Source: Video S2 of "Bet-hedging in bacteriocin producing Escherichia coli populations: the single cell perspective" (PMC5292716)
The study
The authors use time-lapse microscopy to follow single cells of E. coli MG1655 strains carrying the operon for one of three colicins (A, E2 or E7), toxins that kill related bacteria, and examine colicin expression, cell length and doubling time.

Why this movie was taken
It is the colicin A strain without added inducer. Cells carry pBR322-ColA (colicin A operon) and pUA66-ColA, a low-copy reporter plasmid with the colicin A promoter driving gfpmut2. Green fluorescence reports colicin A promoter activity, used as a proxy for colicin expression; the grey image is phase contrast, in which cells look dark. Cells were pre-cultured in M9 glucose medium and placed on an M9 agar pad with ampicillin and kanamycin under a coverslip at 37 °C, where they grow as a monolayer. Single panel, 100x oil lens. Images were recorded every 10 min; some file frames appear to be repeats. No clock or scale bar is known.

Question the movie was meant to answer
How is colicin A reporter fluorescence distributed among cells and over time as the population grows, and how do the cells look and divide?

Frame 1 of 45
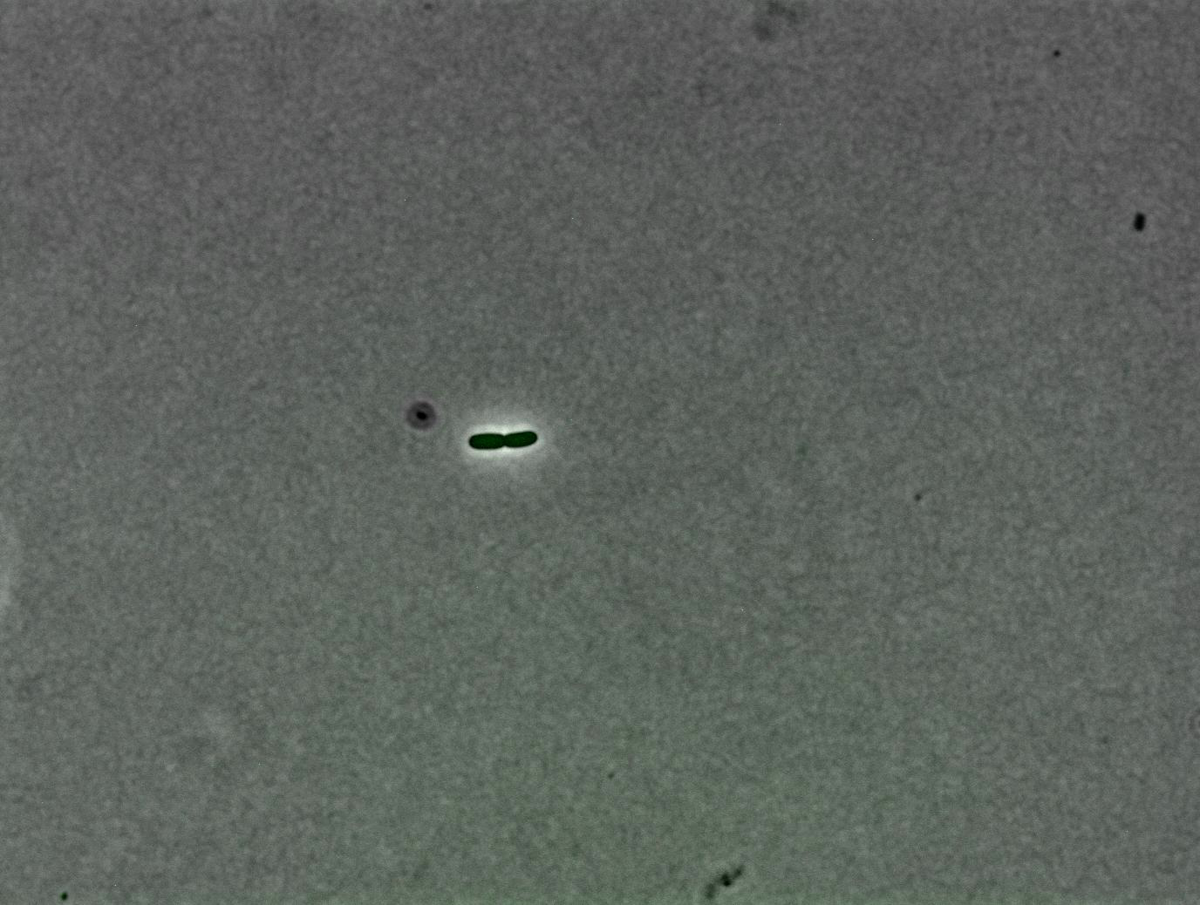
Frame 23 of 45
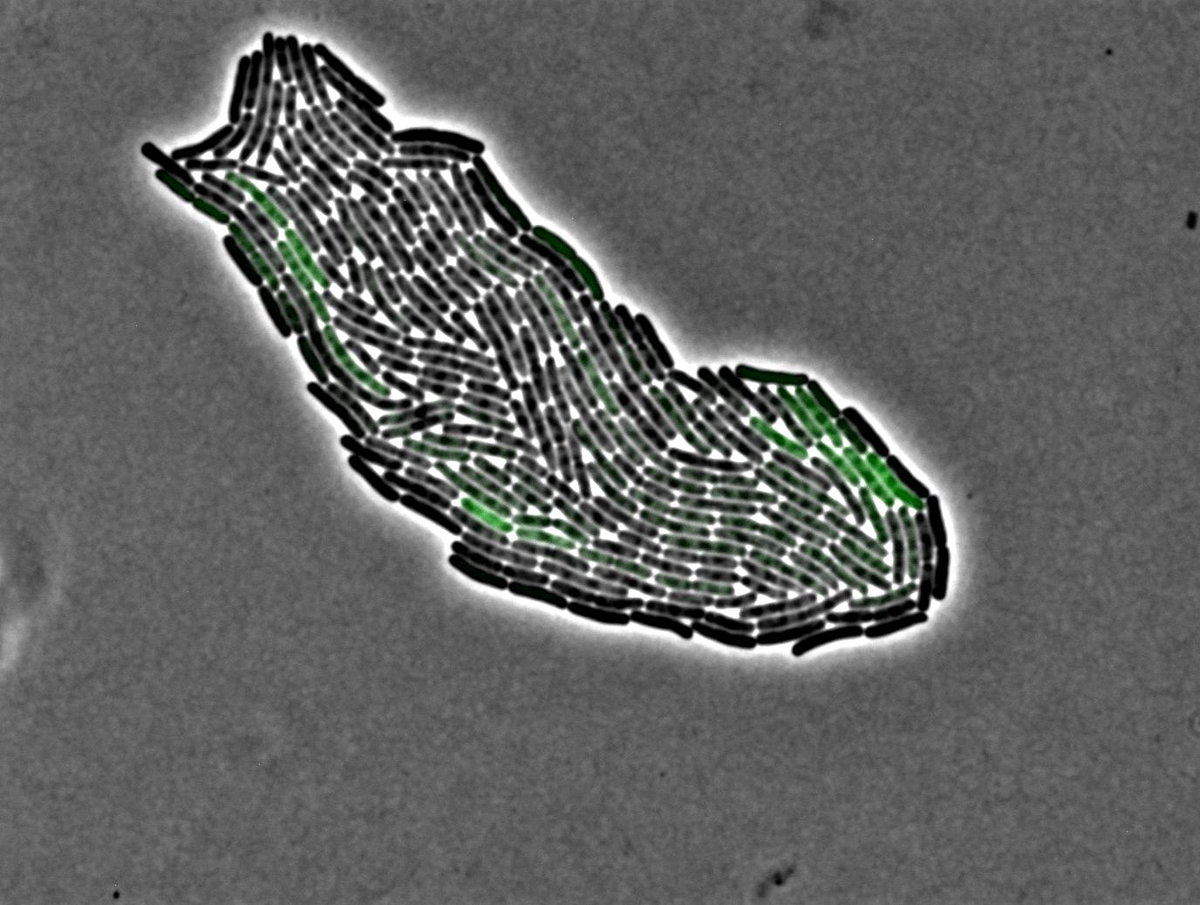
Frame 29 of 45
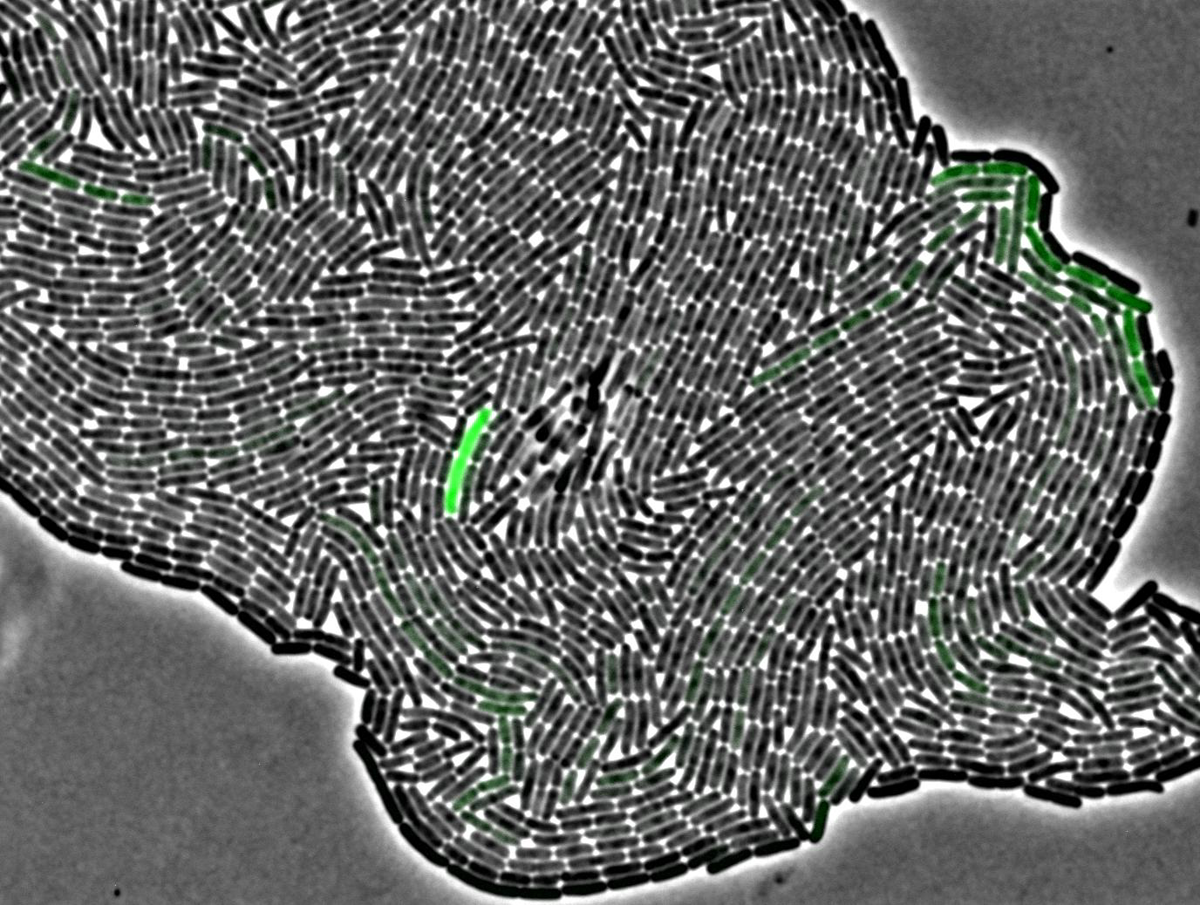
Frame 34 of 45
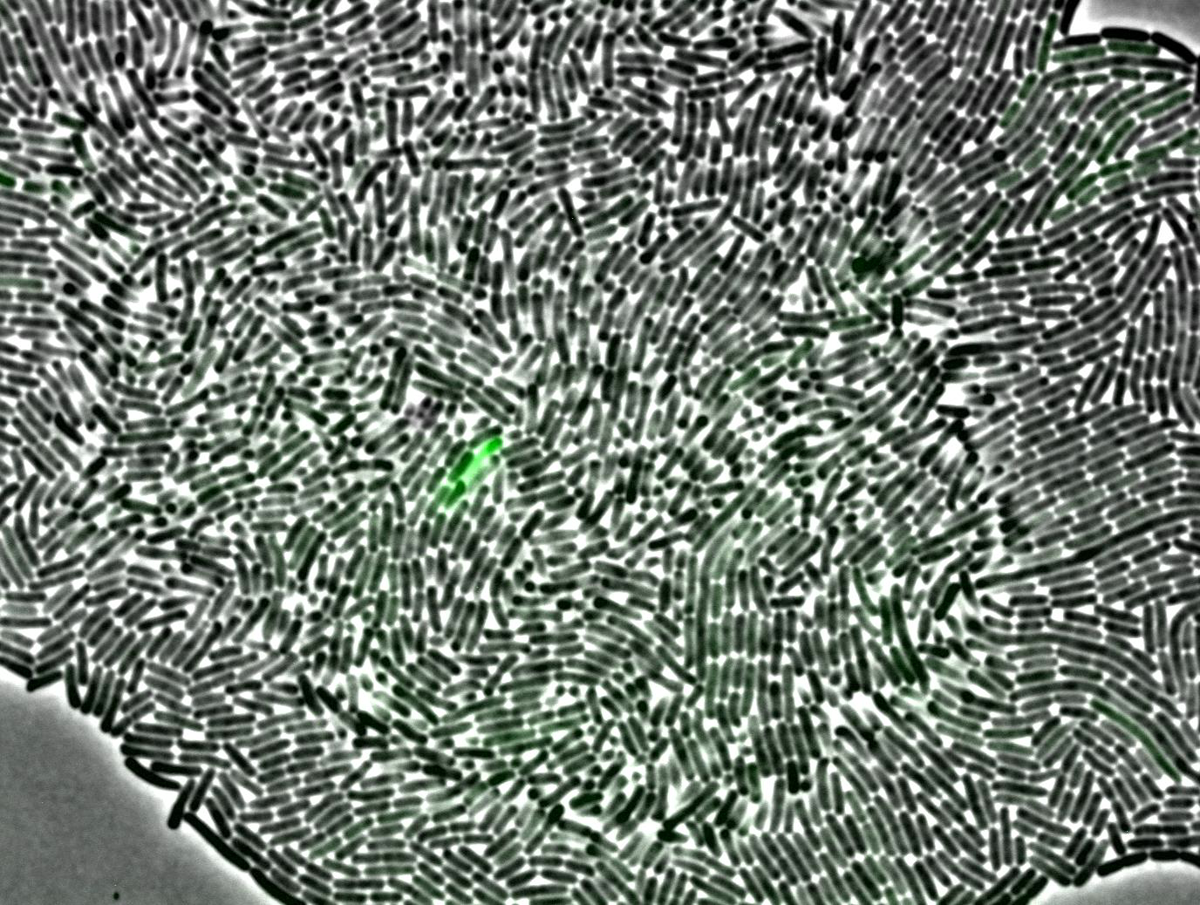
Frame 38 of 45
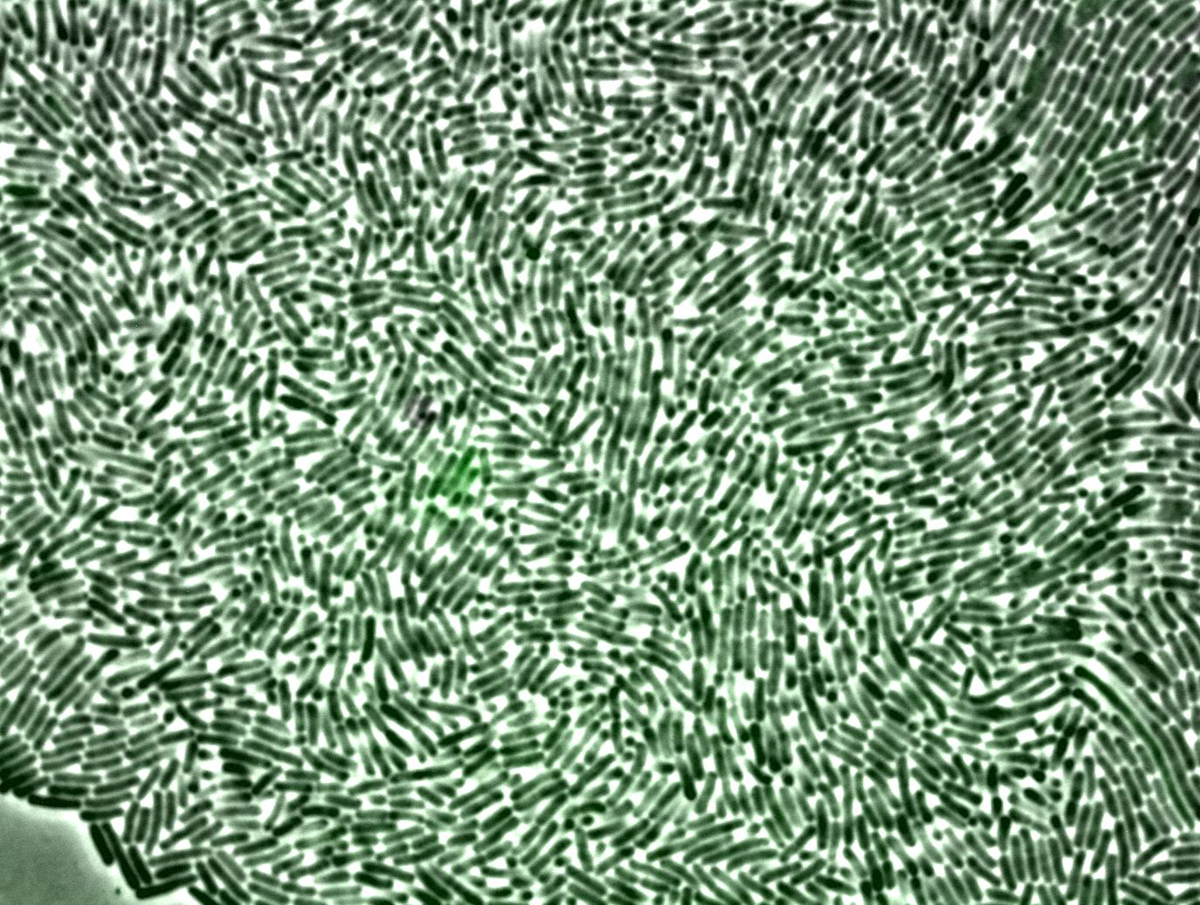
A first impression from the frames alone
Sister cells brighten together, several generations after an early bright ancestor in the same region. Seen: one rod near one end of the file brightens at frames 12-13. The end block is moderately bright at frames 14-16, as is the hook that grows from it at frames 21-22. A coherent margin patch then rises steeply between frames 23 and 24 and is very bright by frame 26. Many adjacent, probably related rods rise in about one generation while most of the colony stays dim. Established: stable GFP alone would halve at each doubling, so renewed promoter activity is needed. Inference: independent spontaneous DNA damage in each cell would not give such a compact, synchronous group. A shared inherited state could (low LexA, altered plasmid copy number, a promoter or repressor mutation, or damage in a recent ancestor). A local margin effect such as oxygen for GFP maturation is an alternative, though other margin stretches stay dim. Lineage is judged by position, because some frames are not shown.

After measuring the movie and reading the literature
Bright edge patch grows mainly from one cell
The brightest part of the colony-edge patch comes from one bacterium that switched on strongly while its sister stayed dim, not from sisters switching on together, although a neighbouring row of cells also brightened moderately.

First, what the evidence cannot settle. The proposal that sisters co-fire because of an old inherited state needs complete lineages, many sister pairs and constitutive and SOS markers; none is available. Two results also go against a purely single-cell account: a neighbouring row brightens moderately at nearly the same time, both its daughters together (12 to 52/57, frames 21-22), and in the E7 movie a second adjacent rod follows the first within one or two frames.

The early event is real. One rod is brightest at frames 11-12 and its two daughters at frame 13. Hand tracing leads from them to two rows of the hook at the later margin. Some brightening at frames 14-20 is not biology, since the green level of the whole colony jumps between frames (median 6, 20, 6; then 35, 3, 30).

The steep flare is real too, but its very bright core starts as one rod in 1 of 1 patch. At frame 24 a single undivided object exceeds the bright threshold; there are two at frame 25 and four bright rods at frame 26. Mean green rises 40, 76, 196 over frames 22-24 while the rod grows from 55 to 104 px, so new GFP is being made. Its one sister is flat to frame 23, beyond which I did not follow it securely. The line was fading before it fired (86, 53, 32/40), so a lasting bright state was not carried down it.

The moderate halo is mixed. Row 2 traces to a dark end rod rather than the early bright one. The match at frames 22-23 is good; at 21-22, where the hook bends, it is favoured but less secure (residual 4.6 against 8.4 px), and compression smears dim green. The firing cell's link is the outermost green row in either match.

Elsewhere, one interior rod flares alone at frames 25-26. Of two onsets zoomed in other movies, both start with one rod, and one of these gains an adjacent rod. The control one shows that the colicin operon is not required for a bright group.

The paper already describes hotspots and stochastic switching, and its lineage trees for colicins A and E7 show isolated or neighbouring late branches rising. What remains is the dissection of one patch. The trigger is untested; spontaneous SOS induction is the usual candidate. I judge the core an ordinary single-cell switch made to look collective by division, with a possible weak neighbour or shared-cause effect in the halo.

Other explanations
1. Inherited primed state from the bright ancestor (0.15 as a contributor). For: the firing cell descends from the ancestor; rows 1 and 3 are above colony average at frames 20-22. Against: 1 of 1 sister flat, row 1 fading beforehand, and row 2, traced to a dark end rod (8, 5 at frames 12-13), rises.

2. Short-range or recent-common-cause group effect (0.2 for the moderate halo; below 0.1 for the core). For: row 2 rises beside rows 1 and 3; row 2's two daughters rise together; E7's second adjacent rod. Against: a row-2 relative next to it stays at 2 at frame 22, the adjacent outer margin cells read 0-1 (overlay may clip these), and the control onset is a single rod. Damage in row 2's mother would explain its two daughters without any early ancestor.

3. Oxygen or margin effect on GFP maturation (below 0.05 for the core): outermost cells and other margin stay dim, an interior rod flares.

4. Promoter or repressor mutation (0.03): pixels above 80 fall 7298, 6214, 4367, 3066 at frames 26-29 (whole frame); cell movement out of view and growth complicate this.

5. Exposure or offset: explains colony-wide changes at frames 14, 17, 19, 20, not the local flare.

6. Glare and compression smear: probably inflate neighbours from frame 24; cannot create row 2 at frame 22, before the bright rod existed, but may raise it.

7. Row-2 tracking error at frames 21-22 (0.25): if row 2 left the block, a row called 4 (also not a descendant of the ancestor by my tracing) would be the riser. The firing cell's own link, outermost green row to outermost green row, is the same in both; chance that it is wrong about 0.1.

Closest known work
PMC5292716 (source, opened) is nearest: same strain and reporter, hotspots, stochastic switching and lineage trees; S4 already shows a single branch firing. Left as new: only the dissection of this one patch (one firing cell, flat sister, moderate rise in another row). PMC2994835 (opened by keyword, only abstract/introduction passages returned): colicin and other LexA-controlled promoters vary between clonal cells; no lineage tracing in what I read. PMC4353708 (keyword query, no matches for lineage, daughter, sister or microcolony; search abstract read): time-lapse of the colicin E2 operon in single cells; different colicin. PMC6297224 (abstract only): multi-generation RpoS pulses, different regulator. A search for spatially correlated expression in bacterial groups did not return the paper I recalled, so nothing is claimed from it.

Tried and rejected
Whole-frame green cannot follow the event because exposure or offset jumps. One-row-shifted matches were rejected for frames 22-23; for 21-22 the first affine test was indecisive, and without the bent inner row it favours the chosen match. My earlier statement that E7 begins with one rod is kept but narrowed: a second adjacent rod follows. No statistic over many sister pairs was made. S5 and S7 movies were not opened; E2 and mitomycin onsets were not traced.

